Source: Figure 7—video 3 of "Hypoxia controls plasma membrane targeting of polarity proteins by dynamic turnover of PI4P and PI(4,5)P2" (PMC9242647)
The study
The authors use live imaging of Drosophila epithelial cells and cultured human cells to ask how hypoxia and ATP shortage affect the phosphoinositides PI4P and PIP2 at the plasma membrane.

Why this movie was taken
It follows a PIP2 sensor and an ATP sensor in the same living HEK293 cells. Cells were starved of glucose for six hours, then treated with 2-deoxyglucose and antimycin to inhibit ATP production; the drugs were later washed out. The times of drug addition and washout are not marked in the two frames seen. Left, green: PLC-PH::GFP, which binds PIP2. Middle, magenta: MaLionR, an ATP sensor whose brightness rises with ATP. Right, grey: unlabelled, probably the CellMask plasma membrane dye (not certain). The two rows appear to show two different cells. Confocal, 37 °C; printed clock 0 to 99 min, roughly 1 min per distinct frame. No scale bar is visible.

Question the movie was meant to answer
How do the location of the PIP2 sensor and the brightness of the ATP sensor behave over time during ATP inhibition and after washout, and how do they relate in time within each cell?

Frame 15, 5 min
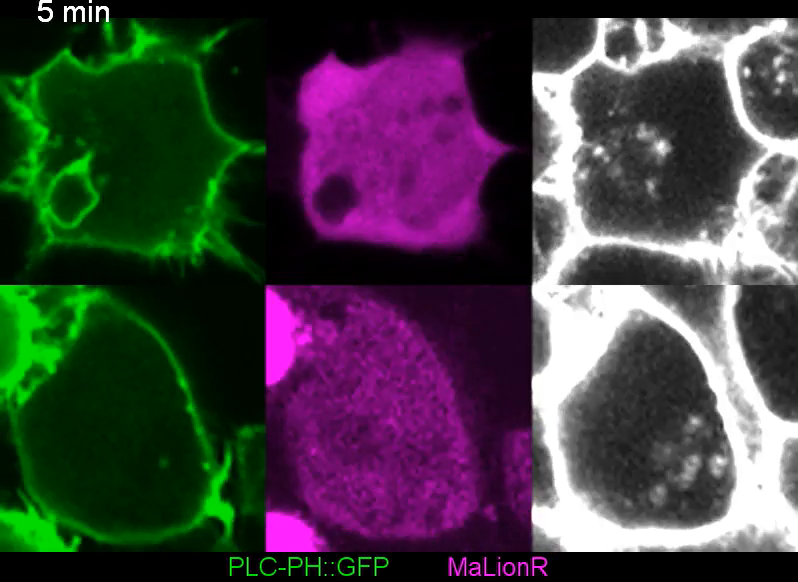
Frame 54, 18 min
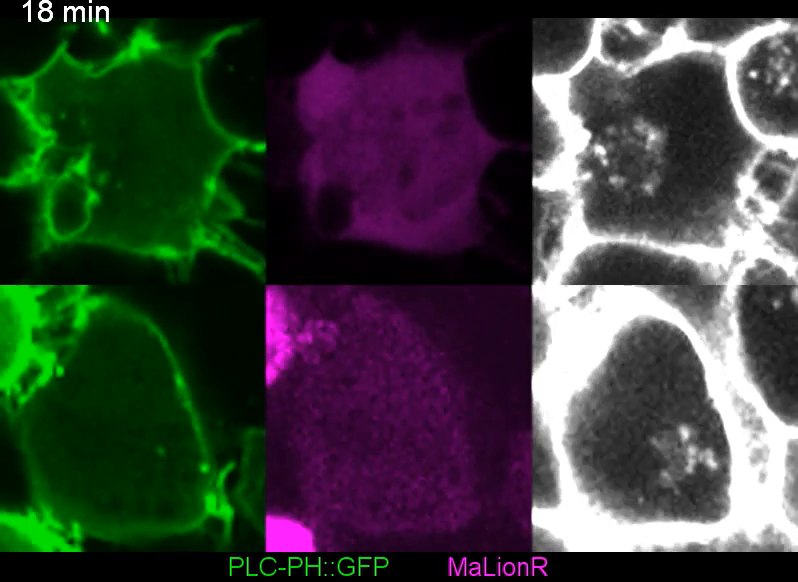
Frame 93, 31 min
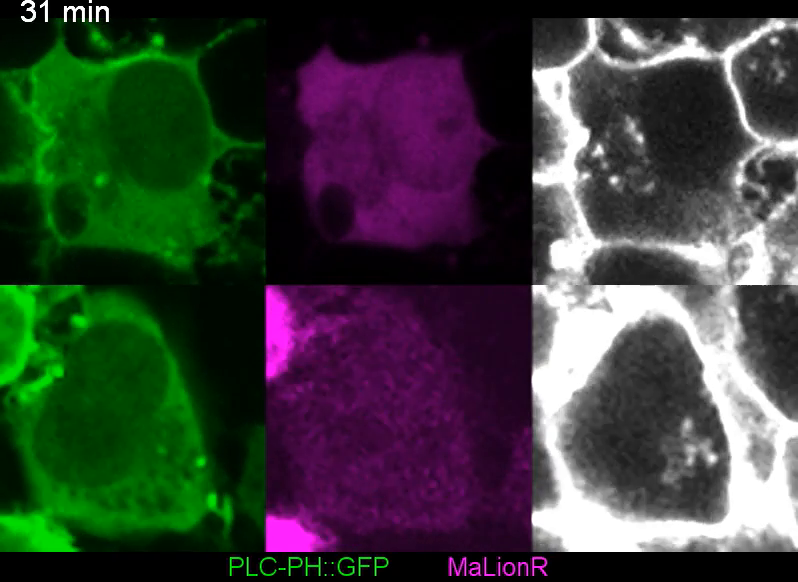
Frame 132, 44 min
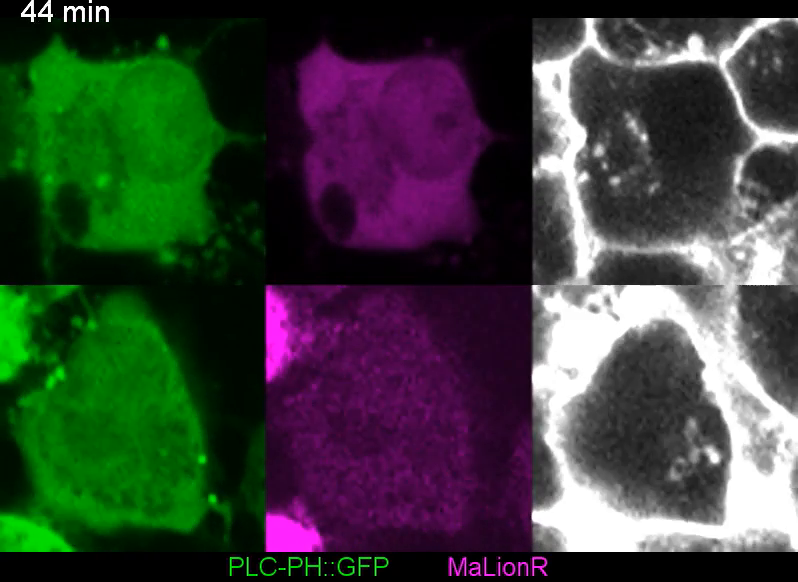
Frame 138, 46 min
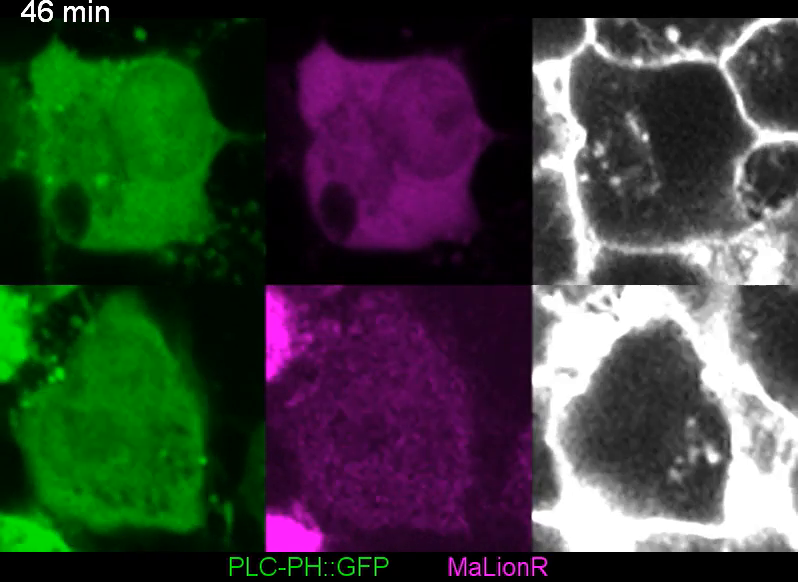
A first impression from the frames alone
PIP2 is not a simple function of the ATP signal: long delay on loss, little or none on return. Seen: at 8 to 18 min MaLionR is very low but the PLC-PH outline is present; at 36 to 46 min MaLionR is slightly higher yet the outline is nearly gone; at 65 min the upper cell has its outline back while MaLionR is only partly recovered. So similar ATP signals coincide with opposite PIP2 states. Inference: slow removal of existing PIP2, a PI4P reserve, reduced PLC or phosphatase activity during shortage, or kinases with high affinity for ATP could produce this hysteresis. A sensor with a floor above the kinase requirement could also mimic it.

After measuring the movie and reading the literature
PIP2 loss lags, but its return matches, ATP signal
In two human cells starved of energy, the membrane lipid PIP2 faded over about half an hour after the ATP signal had collapsed, yet came back with or before the ATP signal; the paper already plots this, and part of the "higher ATP" claim comes from a signal rise that vanished in one minute at what the paper marks as the drug washout.

What cannot be settled comes first: no pH-corrected or higher-affinity ATP sensor was used, so hysteresis against true ATP is untested. The count is two cells of two in one recording.

PIP2 in the plasma membrane is made by ATP-using kinases and removed without ATP. The first reader saw that similar ATP signals go with opposite PIP2 states on loss and on return. The pixels agree. In the upper cell the ATP signal is half gone at 5 min and the PIP2 ratio half lost at 27; in the lower cell, 6 and 16 min. On return, upper PIP2 half-recovers at 65 min and ATP at 66; lower PIP2 at 74 min, with ATP barely up. When each medium gets its own sensor floor, at 20% of the ATP signal range PIP2 reads 2.51 on loss and 2.04 on return, and 3.52 and 2.09. So the loop does not rest on the offset below.

Two corrections. There is no silent delay: 10% is lost by 4-6 min. And the "slightly higher" ATP signal at 36-46 min is doubtful: it creeps up 43% and 21%, then falls in one frame in both cells, without a change in green or lower-row background. Video 2 repeats this in two cells; the hypoxia movie lacks the fall. The cause is unidentified, and the paper's control curve jumps upward first, which does not fit one simple offset.

The simplest account, inferred, is a stock that drains slowly and refills fast, read with a sensor blind at low ATP. A stock model beats a static curve on MaLionR in both cells, but the loss is straighter than an exponential, which simple drainage does not predict and a hidden further fall of ATP could. In video 4 (one cell) PI4P half-returns about 13 min before PIP2, yet it is lost slightly first, against a PI4P reserve in that cell and against the paper's population order.

The paper has the finding: Fig 7B shows these cells (n=13 synchronous, n=12 PIP2 slightly first), Fig 7B' plots both curves, and the Discussion offers kinase-phosphatase balance and low effective Km. Slow loss and MgATP-driven refill are also known from channel rundown. What remains is a caution about MaLionR floor values and the matched-signal comparison. The finding is real and ordinary.

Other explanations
1. Hidden further fall of ATP under the sensor floor, PIP2 following true ATP on one curve (0.25). For: PIP2 leads MaLionR in the lower cell; linear rather than exponential loss. Against: 10% loss already at 4-6 min, while MaLionR was still falling. The needed test, a higher-affinity or pH-corrected ATP sensor, cannot be run here. The static-curve misfit used MaLionR and does not exclude this.
2. Non-ATP change of MaLionR (pH, medium, other) making the 8-46 min rise (0.6 for that part; 0.05 for the whole loop). For: one-frame fall in 2 of 2 cells here, repeated in video 2. Against: the paper's control curve also creeps up but jumps upward before falling at medium change (Fig 7B', read by eye), so one common offset does not explain all; cause not identified. Floor correction leaves the loop.
3. GFP bleed-through into MaLionR (under 0.03): green stays high as MaLionR steps down.
4. Slowed PLC or phosphatase, or InsP3 competing for PLC-PH (0.08): untested; no inhibitor or second PIP2 probe.
5. Focus, shape or bleaching (under 0.05): outline recovers in both cells; cell shape does change after washout.

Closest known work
Nearest: PMC9242647 (opened, the source): same cells, same slow loss and concurrent or early return, same family of explanations. Left as new: only the floor-corrected matched-signal comparison (2 cells) and the note on the MaLionR creep and one-frame fall. PMC4938026 (opened in passages; review): KATP channel rundown through phosphoinositide loss and refill by MgATP and lipid kinases; same principle, no live lipid or ATP imaging. PMC8471286 (opened in passages): ATeam ATP sensor in oxygen-glucose deprivation with a pH null sensor; another sensor, shows the control missing here. PMC2755470 (not opened, search listing only): comparison of PIP2 probes. Nine searches found no other paper imaging PIP2 and ATP together; the MaLionR sensor paper was not found.

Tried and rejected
Automatic segmentation of the lower cell followed neighbours; replaced by rays. First video 2 analysis ran out of memory, redone in a check. Bleed-through and background offset tested and rejected for the MaLionR fall. MaLionR rise at 36-46 min as ATP recovery: unsafe. Silent delay before loss: rejected. My earlier draft said PI4P returns about 20 min before PIP2 in video 4; measured, it is about 7 min at 10% and 13.5 min at half. My draft also said PI4P leads MaLionR in video 2 lower cell; the P4M ratio there stayed at 1.5-2.3 with bright puncta nearby and showed no clear return, so I withdraw it as my own measurement. Single-exponential loss rejected in 2 of 2 cells.

